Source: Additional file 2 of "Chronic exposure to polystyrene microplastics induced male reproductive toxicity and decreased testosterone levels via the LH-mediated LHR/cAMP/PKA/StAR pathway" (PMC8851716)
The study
The authors give male mice drinking water containing polystyrene microplastics (0.5, 4 or 10 µm) for 180 days and examine the reproductive system. They also expose cultured primary Leydig cells, the testosterone-producing cells of the testis, isolated from 3-week-old BALB/c mice, to study mechanism.

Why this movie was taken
It is the live-cell imaging of particles together with cells. The caption says only "Cell imaging", but the colours and 10 µm scale bar match the paper's live-imaging figure: primary Leydig cells exposed to fluorescent 4 µm polystyrene microplastics, filmed by spinning disc confocal microscopy. Green is a fluorescent label described as filamentous actin; red is the microplastic spheres. The 4 µm size was chosen for ease of observation. Single panel, no clock in the frames. The frame interval and total duration are not stated; the stills in the matching figure are from between 50 and 170 min. Scale bar 10 µm.

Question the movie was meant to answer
How do Leydig cells and microplastic particles interact over time, and does the shape of the cells change?

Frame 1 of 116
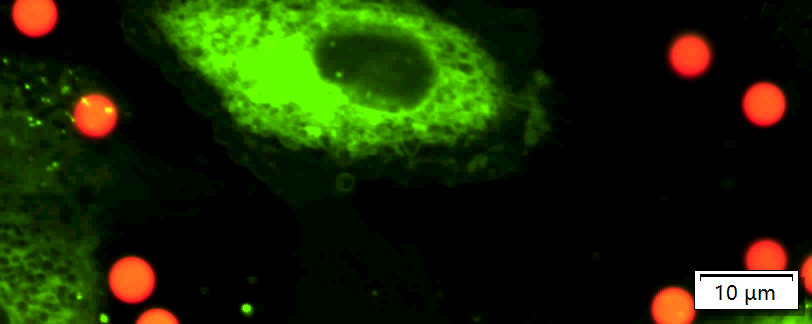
Leydig cells make testosterone from cholesterol, using mitochondria and an extensive smooth ER, and often store the precursor in lipid droplets. They are not specialised phagocytes, so the experiment asks whether they nonetheless capture 4 µm polystyrene spheres. Engulfing something that large normally requires actin to push the membrane around it, and the cell's shape may change as a result.

At the start, the central cell is spread and looks intact. Its oval nucleus excludes most of the label, and a dense mass beside it probably marks the crowded Golgi and ER region. The surrounding cytoplasm is a mesh with small dark gaps, plausibly lipid droplets or mitochondria. The label is described as filamentous actin, but I see no clear stress fibres, and this pattern looks more like cytoplasm or internal membranes, so I would not read brightness as actin assembly. A thin, faint lamella surrounds the cell body, with a small ring at its lower edge that could be a macropinosome.

The dimmer neighbour on the left carries bright puncta, possibly endosomes or lysosomes. One sphere sits at its margin with small bright spots over it, suggesting contact, though a single plane cannot show uptake. Most other spheres lie free of the cell bodies, and no sphere is clearly inside the central cell.

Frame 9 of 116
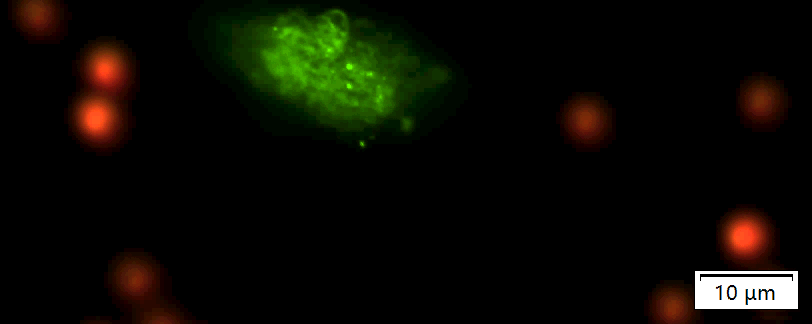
The central Leydig cell has not shrunk or lost its nucleus. The focal plane has jumped, probably to near the cell's domed top, and the flatter neighbours and most spheres have dropped out of focus. Up to that jump the cell kept its spread outline and intact nucleus. The new plane cuts folded cytoplasm, puncta that may be endosomes, and a ring nearly 3 µm across that could be a large vesicle or ruffle. No sphere fills it.

Just before the jump, a slightly different plane showed a thin, continuous labelled rim around the nucleus. That looks like nuclear envelope, which is continuous with the ER, and strengthens the internal-membrane reading of the label.

Several spheres to the right shift by many micrometres without a consistent direction, so they are probably drifting freely. The sphere at the left neighbour's margin barely moves, consistent with adhesion. It stays brighter than most other stationary spheres in the new plane, so it may sit higher, perhaps on the cell. A second sphere has arrived beside it. Neither shows uptake.

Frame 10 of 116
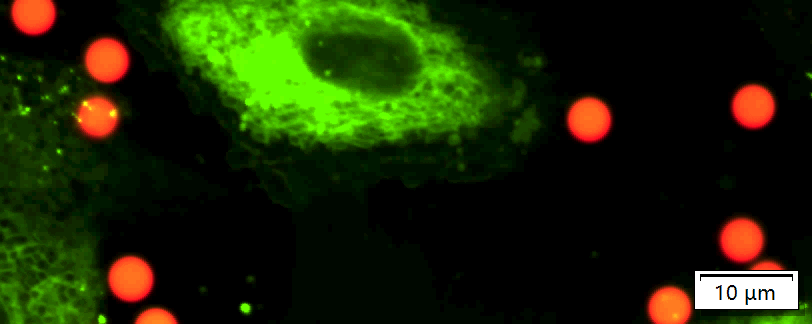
The central Leydig cell has kept its organisation. With the focus back near the original plane, the oval nucleus, dense perinuclear mass, cytoplasmic mesh and thin surrounding lamella all reappear, so the domed view was an optical section rather than rounding or collapse. The large ring is absent here, so it probably belongs to the upper part of the cell. Faint strands in the lamella could be small folds or peripheral ER, and no sphere lies within it.

The sphere at the left neighbour's margin has held its place and again carries several labelled puncta, which favours sustained contact. These could be vesicles in a thin cell edge above or below it, or membrane stuck to it. No continuous rim encloses it, so engulfment remains unproven. The newly arrived sphere has shifted by about 1 µm and now stands clear of it, so it is probably not firmly attached.

One correction: a sphere far from the central cell was also bright in the higher plane, so brightness there was weak evidence of sitting on a cell.

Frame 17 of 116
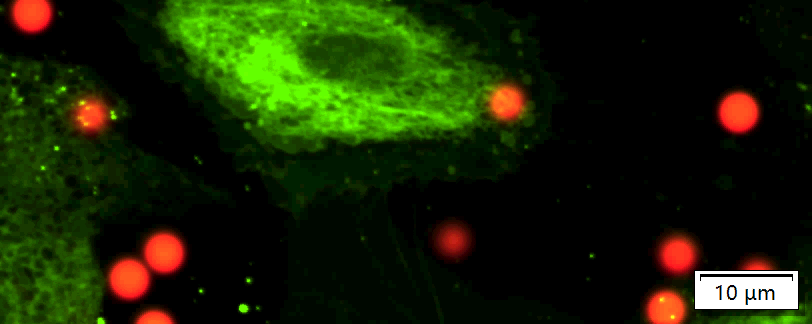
The central Leydig cell has probably made contact with a sphere. The sphere approached from the right, covering nearly 9 µm almost steadily towards the cell, crossed the outer lamella and slowed where the labelled cytoplasm begins. Its last sideways shift of about 1 µm suggests it is not yet rigidly held. Such inward travel would fit binding to the cell surface and rearward carriage by actin flow, as beads on other cells do, but drift followed by sticking could explain at least the first part.

Label now overlaps the sphere without forming a closed rim, so this could be cytoplasm above or below it or early wrapping; uptake is unproven. Straight strands run through the cytoplasm towards it. They may be actin bundles or aligned ER, so I soften my earlier remark about absent fibres, although a lower focal plane may simply reveal them.

The left neighbour keeps its sphere with the puncta, which blurs while resting spheres stay sharper, suggesting the cell holds it higher. The loose sphere beside it has left, confirming weak attachment.

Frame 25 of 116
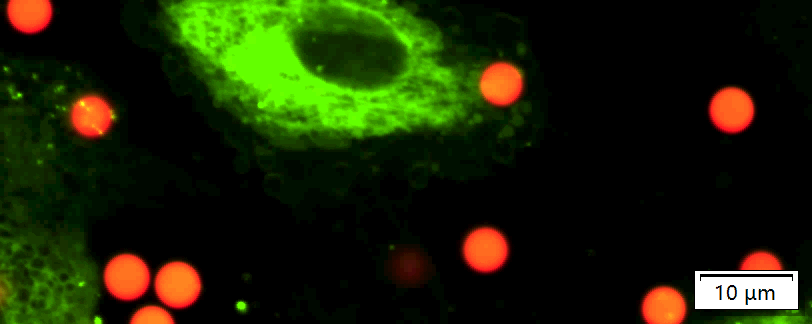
The central Leydig cell is keeping its sphere but has not visibly engulfed it. The sphere no longer travels straight inward. It creeps about 2 µm along the border between lamella and dense cytoplasm, in small steps that mostly keep one direction. That path fits a particle bound to a membrane and cortex that are themselves moving, though rolling on a loose attachment could look similar. In the nuclear plane the sphere is sharp and almost free of label. The overlap seen earlier in a lower plane was therefore probably lamella beneath it, which weakens the case for early wrapping.

The straight strands persisted in planes cutting the nucleus, so a lower focus alone does not explain them. They are now less distinct, perhaps because the cytoplasm has rearranged. Rings up to almost 3 µm wide scallop the lamella and vary with focus. They could be macropinosomes, ruffles or small blebs, and none contains a sphere.

The left neighbour's sphere wanders by about 1 µm and returns, as if tethered. Spheres passing below the central cell wander without sticking.

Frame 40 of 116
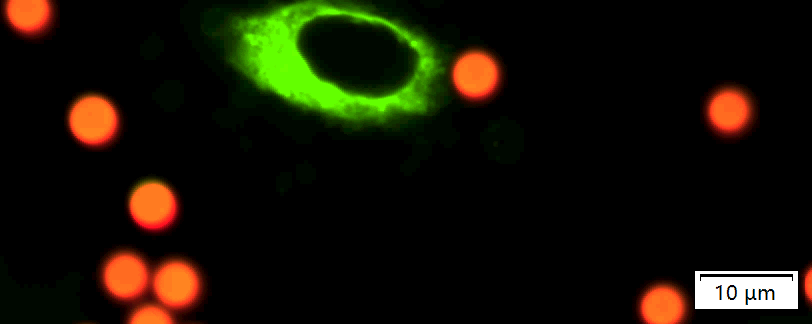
The central Leydig cell is drawing its sphere inward again. Since frame 25 the sphere has moved about 3 µm towards the nucleus in small steps of nearly constant direction, which fits coupling to rearward-flowing cortical actin better than free drift. In lower planes, patchy label increasingly overlaps it, but the present high plane shows it sharp and without a closed rim. It is probably riding on the sloping cell surface, perhaps with cytoplasm or an early cup beneath it. The spheres' uniform tint is probably bleed-through, since a passing free sphere shows it too.

The cell's apparent narrowing is again optical sectioning near its top: it was still spread at frame 37. By then rounded, labelled lobes had become clearer along its lower margin, possibly blebs or ruffles, though focus contributes. Beyond that margin, small gaps have opened since about frame 30 between the lamella and a very dim sheet, probably the edge of a third cell, so a contact there may be loosening.

The left neighbour's sphere is sharper here than in the lower planes, supporting a raised attachment. A row of puncta has slid nearly 3 µm from the sphere's edge out along the cell's tapering process, keeping its spacing, so the cell is probably carrying it.

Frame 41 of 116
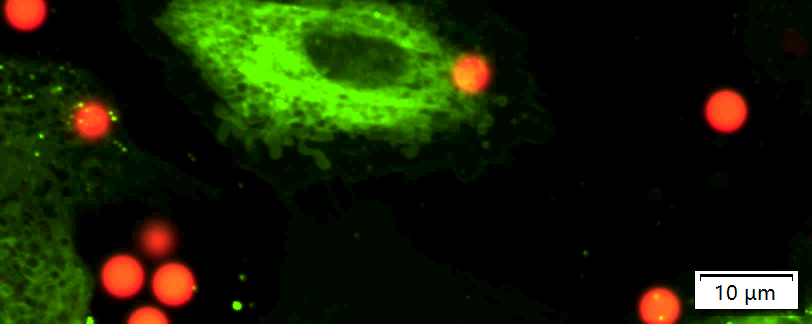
The central Leydig cell is holding its sphere in place rather than drawing it further in. The sphere's small leftward step is shared by the resting spheres, so it comes from the field shifting. With focus back near the nuclear plane, the held sphere looks smaller and dimmer than the resting ones, as if cut below its middle. That strengthens the idea that it sits raised on the cell. Label overlaps it on the cell-facing side, which fits a sloping surface or a shallow cup beneath it, but no closed rim shows uptake.

The cell is still spread. Its lower margin bears blunt, finger-like lobes about 1 µm wide, filled evenly and lacking the mesh of the cell body, so they are probably organelle-poor blebs or ruffles.

The left neighbour keeps its sphere and puncta. A separate pair of puncta lies in the dark gap beyond its edge and has kept its place on the glass, so it is probably an adherent membrane remnant, perhaps from a retraction fibre. The row gliding along the cell's process behaves differently and probably belongs to the cell.

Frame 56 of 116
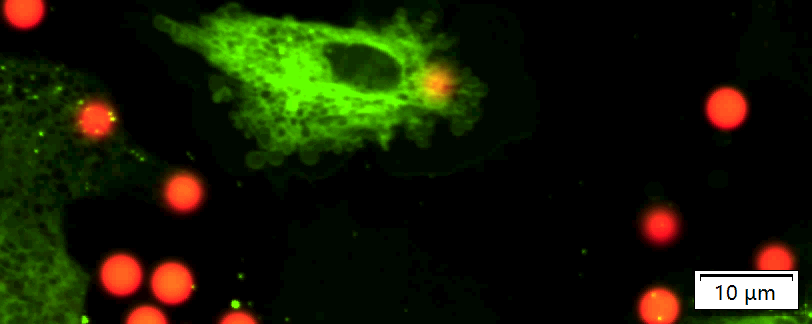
The central Leydig cell is now truly retracting and blebbing. The resting spheres keep their focus, so unlike the earlier narrowing this is not just optical sectioning. From about frame 46 the labelled body loses roughly a quarter of its area, its upper-left end tapers to a thin tail, and the nuclear profile shortens from about 11 to 8 µm. Rounded lobes, first prominent below, now stud most of the margin; they come and go between frames, which favours blebs over ruffles. Myosin-driven contraction probably raises internal pressure, pushing membrane out where the cortex is weak, as in other blebbing cells (PMC3989058). The faint surround does not follow the body inward: its scalloped edge becomes smooth and bows outward, suggesting a fluid-filled membrane blister rather than a flat lamella. Its contact with the dim sheet below has largely parted by frame 45, around when the retraction starts.

The held sphere moves about 3.5 µm inward, partly carried by the shrinking margin. It becomes dim and blurred with label across it, so the thickening cell may be lifting or partly covering it. Uptake remains unproven.

The left neighbour holds a sphere without blebbing, although its lower margin slowly withdraws by about 1 µm. Particle stress, phototoxicity in this brightly labelled cell and early death all remain possible.

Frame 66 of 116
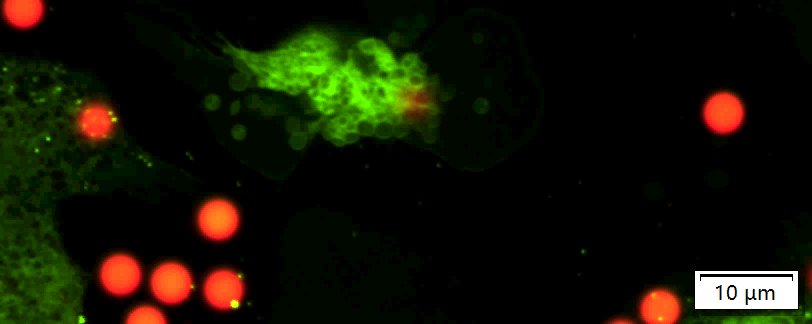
The central Leydig cell is collapsing inward. The sphere-bearing side draws in first, and the labelled body shortens progressively from about 36 to 30 µm by frame 64. The opposite end and lower flank then pull back abruptly, leaving about 24 µm by frame 66. Fine strands left at that end look like retraction fibres, the tethers of failing adhesion. The nuclear profile shrinks, then can no longer be identified while resting spheres stay sharp, so the cell is probably rounding and lifting its nucleus out of plane; condensation is possible too.

Pale 1.5–2 µm discs now stand apart from the body. They could be detached blebs or blebs joined out of plane. The faint surround swells further into smooth, sharply rimmed sacs that change outline between frames, as membrane blisters would.

The held sphere is carried almost 6 µm inward with the retracting margin by frame 64, then swings back about 2.5 µm as the opposite end lets go. It dims further throughout, consistent with passive carriage out of focus; engulfment remains unproven. The neighbour keeps its sphere and stays bleb-free, though its lower margin continues to withdraw slowly. Severe injury or death of the central cell now seems likelier, but its cause is unresolved.

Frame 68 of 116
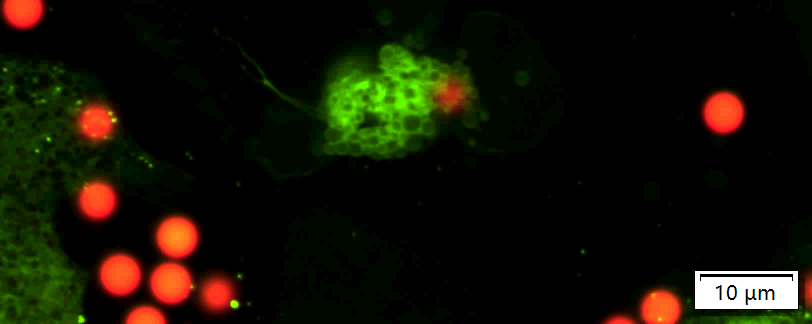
The central Leydig cell has lost its last broad hold at the sphere-free end and rounded up. Between frames 66 and 67 the tapered tail snaps in, leaving a forked strand about 15 µm long, a clear retraction fibre still pinned at the old edge. The labelled body shortens from about 23 to 16 µm and shifts toward the opposite side, as expected when contractile tension is released at one end.

The sphere continues outward by nearly 4 µm with that margin. This travel, opposite to its earlier inward path, shows firm coupling to the cell, and further weakens inward actin flow as the cause of its recent motion; it stays blurred and unenclosed.

The body is now a honeycomb of 1–1.5 µm rounded compartments with bright borders, either crowded blebs or vacuolated cytoplasm from swollen ER. The faint outlines shift with it, supporting attached blisters.

Beside the bleb-free neighbour, a free sphere shifts while its overlapping bright punctum stays, so overlap alone does not prove attachment.

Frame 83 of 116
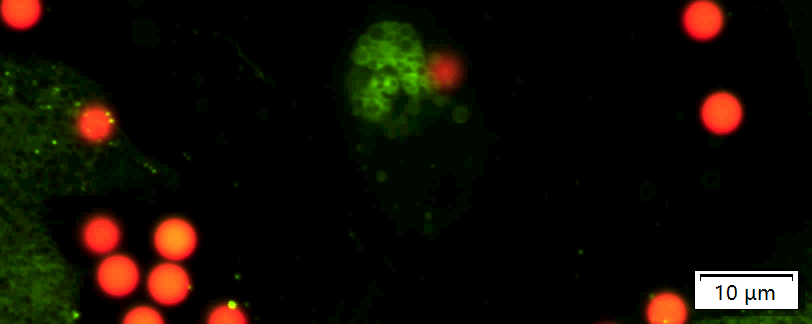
The central Leydig cell is losing its last visible tether and is now a loosely held, rounded remnant. Its retraction fibre is drawn straighter to about frame 72 as the labelled body shifts some 2 µm away. The fibre's visible end then wavers, stopping short of the body at frames 75–76 but reaching its vesicle-studded edge again at 77 and 79. It is released for good by about frame 81, when a short, knobbed stub remains, as a tense membrane strand would recoil. The body drifts part of the way back, and its profile shrinks from about 17 to 11 µm. Pale rounded blebs crowd its edge, then largely disappear by frame 83; resorption, detachment or lifting out of focus could explain this. The honeycomb persists inside, favouring vacuolated cytoplasm. At the same frame as the fibre's release, faint blisters on both sides give way to one large sac below, so the freed remnant has probably swung round.

The sphere stays against the moving margin. At frame 78 it is in sharp focus outside the labelled cytoplasm, weakening my suggestion that the cell was covering it; capture looks like surface attachment. Both body and sphere then dim, consistent with lifting, though label leakage or bleaching is possible. The neighbour remains attached and bleb-free. Death is likely but its cause unresolved.

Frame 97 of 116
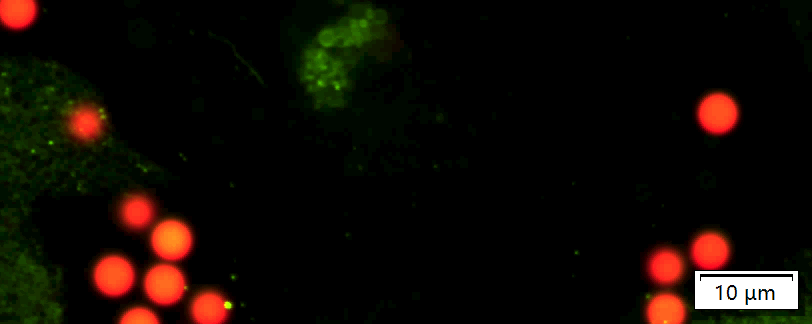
The central Leydig cell's remnant now appears to be rolling or tilting on what little attachment it has. It drifts about 5 µm back toward its old fibre side, yet the abandoned fibre stays pinned and visibly separate, so nothing obvious is pulling it. The compact body becomes a crescent of rounded, bright-bordered compartments, consistent with vacuolated cytoplasm or clustered blebs; tilting through the focal plane could account for much of the shape change.

The sphere dims first, by frame 85, while the compartments remain sharp, so it has probably swung above the plane rather than lifted with the whole cell as I suggested. Its faint glow keeps beside the moving remnant, supporting persistent attachment; the broad concavity facing it is not evidence of a phagocytic cup. The large pale sac becomes ragged and nearly disappears by about frame 90, through rupture, collapse or defocus. The label weakens by about a third, but the neighbour's label fades at least as much, so shared bleaching can explain much of it and leakage need not be invoked.

The neighbour keeps its sphere and shows no blebs, but its lower margin withdraws by about another 1 µm. It is therefore not unchanged, although it shows nothing like the central cell's collapse.

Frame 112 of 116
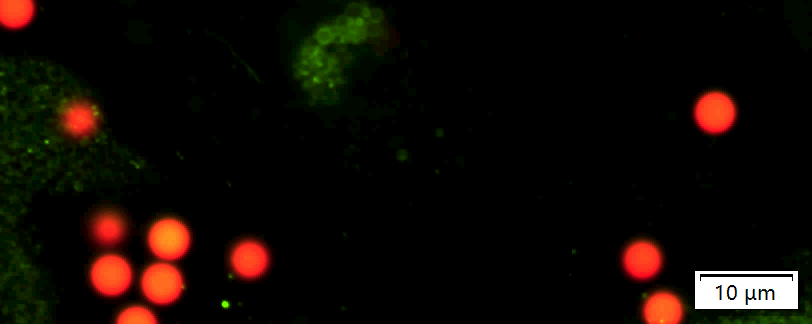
The central Leydig cell's remnant has settled into near-stasis, with no sign of recovery. Its crescent keeps almost the same bright-bordered compartments and moves little beyond the small shift shared by resting spheres, so the earlier rolling or drift has largely stopped. It forms no new lamella and the old fibre stays pinned and separate. A live, rounded cell would often re-spread or keep blebbing, so this fits a dead or dying cell, although nothing here reports membrane integrity. Pale discs up to about 1 µm wide come and go in the area the cell vacated, probably shed vesicles or bleb fragments.

The captured sphere remains a faint, defocused glow beside the remnant, still attached and unenclosed.

The left neighbour is slowly pulling in. Its sphere, the row of puncta on its process and its lower margin all move inward by about 0.5 µm or slightly more, so the sphere is probably carried with the withdrawing cell; this supports attachment but does not require a special anchor shared with the puncta. Speckled label overlaps the sphere without a closed rim. A free sphere repeatedly nears this cell's lower edge and leaves, so close approach does not guarantee capture.

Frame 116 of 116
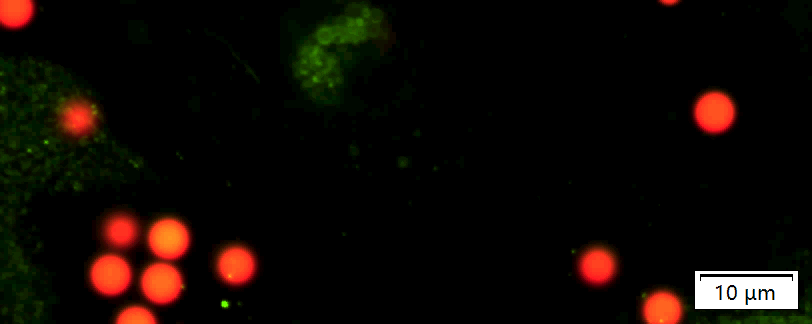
The central Leydig cell's remnant stays essentially still to the end, with the same bright-bordered compartments, no new blebs or lamella, and its abandoned fibre still pinned apart. This fits a dead or dying cell, but without a viability marker that remains an inference. In the vacated area, one pale disc about 1 µm wide persists and wanders by less than 1 µm while smaller neighbours come and go. It is probably a shed vesicle loosely caught on the substrate or on unlabelled membrane. The captured sphere's faint glow stays beside the remnant.

The left neighbour remains attached and keeps its sphere and adjacent puncta nearly fixed, while free spheres wander by up to several micrometres. One of these passes over a stationary punctum, again showing that overlap alone proves neither attachment nor uptake. Since the start this cell's lower margin has drawn back by about 3–5 µm and its label has faded strongly, but without blebbing or rounding.

Overall, the movie supports sphere attachment to both cells but shows no completed engulfment. Only the central cell collapses, and the neighbour shrinks back slowly. Neither change can be assigned to the spheres without particle-free, equally illuminated controls.

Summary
Leydig cells are steroid-producing cells rather than specialised phagocytes, yet here two of them hold 4 µm polystyrene spheres. Times are frame numbers because the interval is unknown. At frame 1 the central cell is spread, with an intact nuclear profile and a meshwork cytoplasm. By frame 17 a sphere has crossed its outer margin and slowed at the dense cytoplasm. Through frame 41 it creeps along and then inward, probably bound to the moving surface. Contact with a very dim sheet below, probably a third cell, loosens from about frame 30 and has largely parted by frame 45. From about frame 46 the cell retracts; by frame 56 blebs stud its margin, probably driven by actomyosin contraction, and the faint surround swells into smooth blisters. The labelled body shortens from about 36 µm (frame 56) to 30 µm (frame 64), then abruptly to 16 µm by frame 68 as adhesions fail, leaving a retraction fibre finally released by about frame 81. A rounded remnant of bright-bordered compartments remains at frame 83, becomes a crescent by frame 97 and is nearly static to frame 116, probably dead or dying. The left neighbour keeps its sphere and never blebs, but its lower margin slowly withdraws by 3–5 µm.

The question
The movie answers the question partly. It shows lasting attachment: the central cell gains a sphere by frame 17, and the sphere then follows its margin inward (to frame 64), outward during recoil (frames 64–68) and beside the remnant (frames 83–116). The neighbour holds another from the start. Uptake is not shown: no closed rim encloses either sphere, and at frame 78 the central cell's sphere lies sharp outside the labelled cytoplasm. Cell shape clearly changes: the central cell goes from spread to blebbing to rounded (frames 46–83), and the neighbour draws in slowly. Contact precedes collapse but is not shown to cause it; phototoxicity or poor cell health could do the same. Particle-free, equally illuminated controls are needed.

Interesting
First, the label outlines a cytoplasmic mesh and, near frame 9, a nuclear rim, whereas F-actin would be expected in stress fibres and cortex. It may report ER or other membranes; I am moderately confident. Co-imaging an ER marker and LifeAct or, after fixation, phalloidin would test this.

Second, the collapsing cell's cytoplasm becomes a honeycomb of 1–1.5 µm bright-bordered compartments (frames 68–83). This could be ER swelling, which in other cells can accompany paraptosis or ion imbalance (PMC7873879), or simply crowded blebs. I am unsure which. Z-stacks with ER and plasma-membrane markers, plus annexin V, a caspase reporter and propidium iodide, would separate these.

Third, a short row of puncta in the left neighbour leaves the edge of the held sphere and glides about 8 µm out along the cell's process (frames 26–83), against the direction in which the margin withdraws, then moves slightly back. Its motion is clear; its nature is a guess. It could be vesicles on a cytoskeletal track or labelled fragments riding on the cell surface. An endosome or lysosome marker, outside-only staining and microtubule or actin inhibitors would distinguish these.

